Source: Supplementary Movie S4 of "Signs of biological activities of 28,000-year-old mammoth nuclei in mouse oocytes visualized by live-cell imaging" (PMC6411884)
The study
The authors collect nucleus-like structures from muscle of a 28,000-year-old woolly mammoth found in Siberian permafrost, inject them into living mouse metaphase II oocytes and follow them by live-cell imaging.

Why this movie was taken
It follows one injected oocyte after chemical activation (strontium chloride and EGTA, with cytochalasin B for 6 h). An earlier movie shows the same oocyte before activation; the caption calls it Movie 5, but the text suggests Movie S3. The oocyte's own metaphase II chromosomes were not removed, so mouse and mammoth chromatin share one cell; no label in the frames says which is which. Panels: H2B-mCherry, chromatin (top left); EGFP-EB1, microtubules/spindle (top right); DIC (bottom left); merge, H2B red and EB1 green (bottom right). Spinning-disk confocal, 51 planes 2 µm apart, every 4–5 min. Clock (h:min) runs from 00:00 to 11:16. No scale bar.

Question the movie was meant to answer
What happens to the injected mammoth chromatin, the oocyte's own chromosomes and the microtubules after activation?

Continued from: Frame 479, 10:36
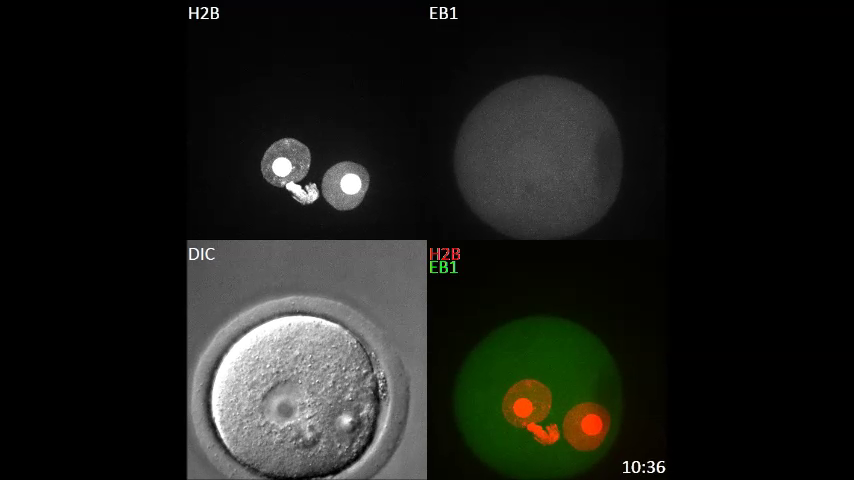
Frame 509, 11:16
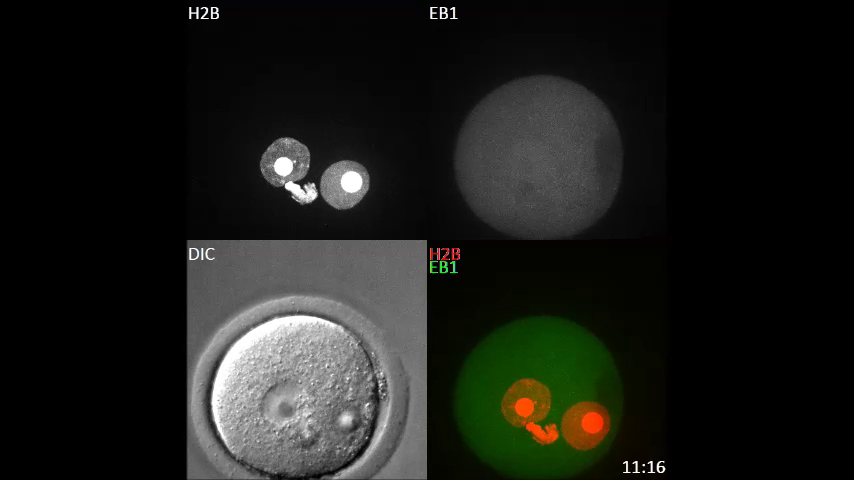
The oocyte ends the movie still in interphase, with growth of its two pronuclei nearly at a standstill. The outer pronucleus widens by at most a few percent and looks rounder, while the inner one does not change. Both keep intact outlines and a single bright H2B sphere. The inner nucleus's speckles persist over these 40 minutes without becoming threads, so small dense chromatin domains now seem likelier than condensation for mitosis. EB1 stays diffuse, with no lasting focus or spindle, as expected while CDK1 activity remains low.

The presumed mammoth mass is unchanged: folded, H2B-labelled, touching the inner pronucleus by one arm at the fainter rim patch, with its other end now almost reached by the outer pronucleus. Over the whole movie, the oocyte completed meiosis II and built two pronuclei from its own chromosomes, whereas the mammoth bulk unfolded early but never resolved into chromosomes, divided or filled out as a nucleus. Perhaps its DNA or proteins are too damaged to be remodelled. A small detached piece probably fared differently: microtubules gathered around it, and a dot that is likely the same piece joined the inner chromosome set at 04:20-04:28. H2B marks both chromatins alike, so its mammoth origin inside the pronucleus is inferred, not shown.

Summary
Strontium normally releases the mouse oocyte from metaphase II by raising calcium, which triggers cyclin B and securin destruction. Here, the oocyte first turned its spindle side-on and moved it inward. By about 01:40 the spindle had joined an EB1-labelled array centred on a small fragment of the presumed mammoth chromatin, and by 02:36 it had absorbed that array. Its chromosomes became unevenly spread, regrouped around 03:00, then separated by 03:16-03:20 with lagging threads, which were largely drawn in by 03:32. A central spindle persisted between the sets. No polar body formed, as expected with cytochalasin B, so both sets stayed inside. A dot that is probably the mammoth fragment joined the inner set at 04:20-04:28. From about 05:28 the sets rounded into pronuclei, which swelled, probably through nuclear import. Their bright H2B bodies, probably nucleolus precursor bodies, fused into single spheres by 06:16 and 06:36. The central spindle was lost by about 09:36, and the cell ended in interphase at 11:16. The large mammoth mass carried H2B throughout and unfolded from a compact body into a V, but never resolved into chromosomes, visibly divided or swelled as a nucleus.

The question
The movie answers this partly. The oocyte's own chromosomes complete meiosis II and form two pronuclei (03:16-06:12), while microtubules pass from a merged spindle to a central spindle and then disperse (01:40, 02:36, 04:00, 09:36). The bulk of the mammoth chromatin stays outside both pronuclei and forms neither a nucleus nor a bipolar spindle. A detached fragment does more: microtubules form a narrow spindle-like array around it (00:56-01:36), and it probably ends inside the inner pronucleus. The fragment was followed from the start but hidden among threads at 03:12, and H2B marks both chromatins, so its final place is inferred. H2B uptake by the mass began before this movie; the earlier movie shows its signal roughly doubling. There is no uninjected control.

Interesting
A bright patch lies inside the inner pronucleus from about 06:48, between the sphere and the mass's arm, as the nucleus first reaches that arm. It could be the absorbed fragment, a tether to the mass, or mouse heterochromatin around the precursor body. I am confident of its position in projection, but unsure what it is. In another mammoth-injected oocyte of this study, one end of the mass overlaps a pronucleus and brightens, so partial incorporation may recur. Single-plane views, a lamin or nuclear-pore marker and mammoth-specific DNA FISH could test it.

The oocyte spindle absorbed the neighbouring array, and anaphase came about two hours later than the 70 minutes after activation reported elsewhere (PMC6680117), if the clock starts near activation. The two need not be linked: other injected oocytes of this study parted their chromosomes anywhere from under 1 h to about 4.5 h on their own clocks, and two of them also showed lagging threads. Compare uninjected and mock-injected oocytes with the same activation, mark kinetochores, and inhibit dynein, kinesin-5 or the spindle checkpoint separately.

The two pronuclei come to look different: the inner one, beside the mass, becomes speckled from about 08:30-08:50 and its nucleoplasm dims, while the outer stays uniform and brightens. This could reflect heterochromatin clustering, foreign DNA or DNA damage. The difference is clear, its cause unknown. Another movie of the study shows a strong phospho-H2AX reporter signal on one injected mammoth mass and a weak one on another, so damage varies between nuclei. H3K9me3 and γH2AX staining with species-specific FISH, repeated in control oocytes, would help.

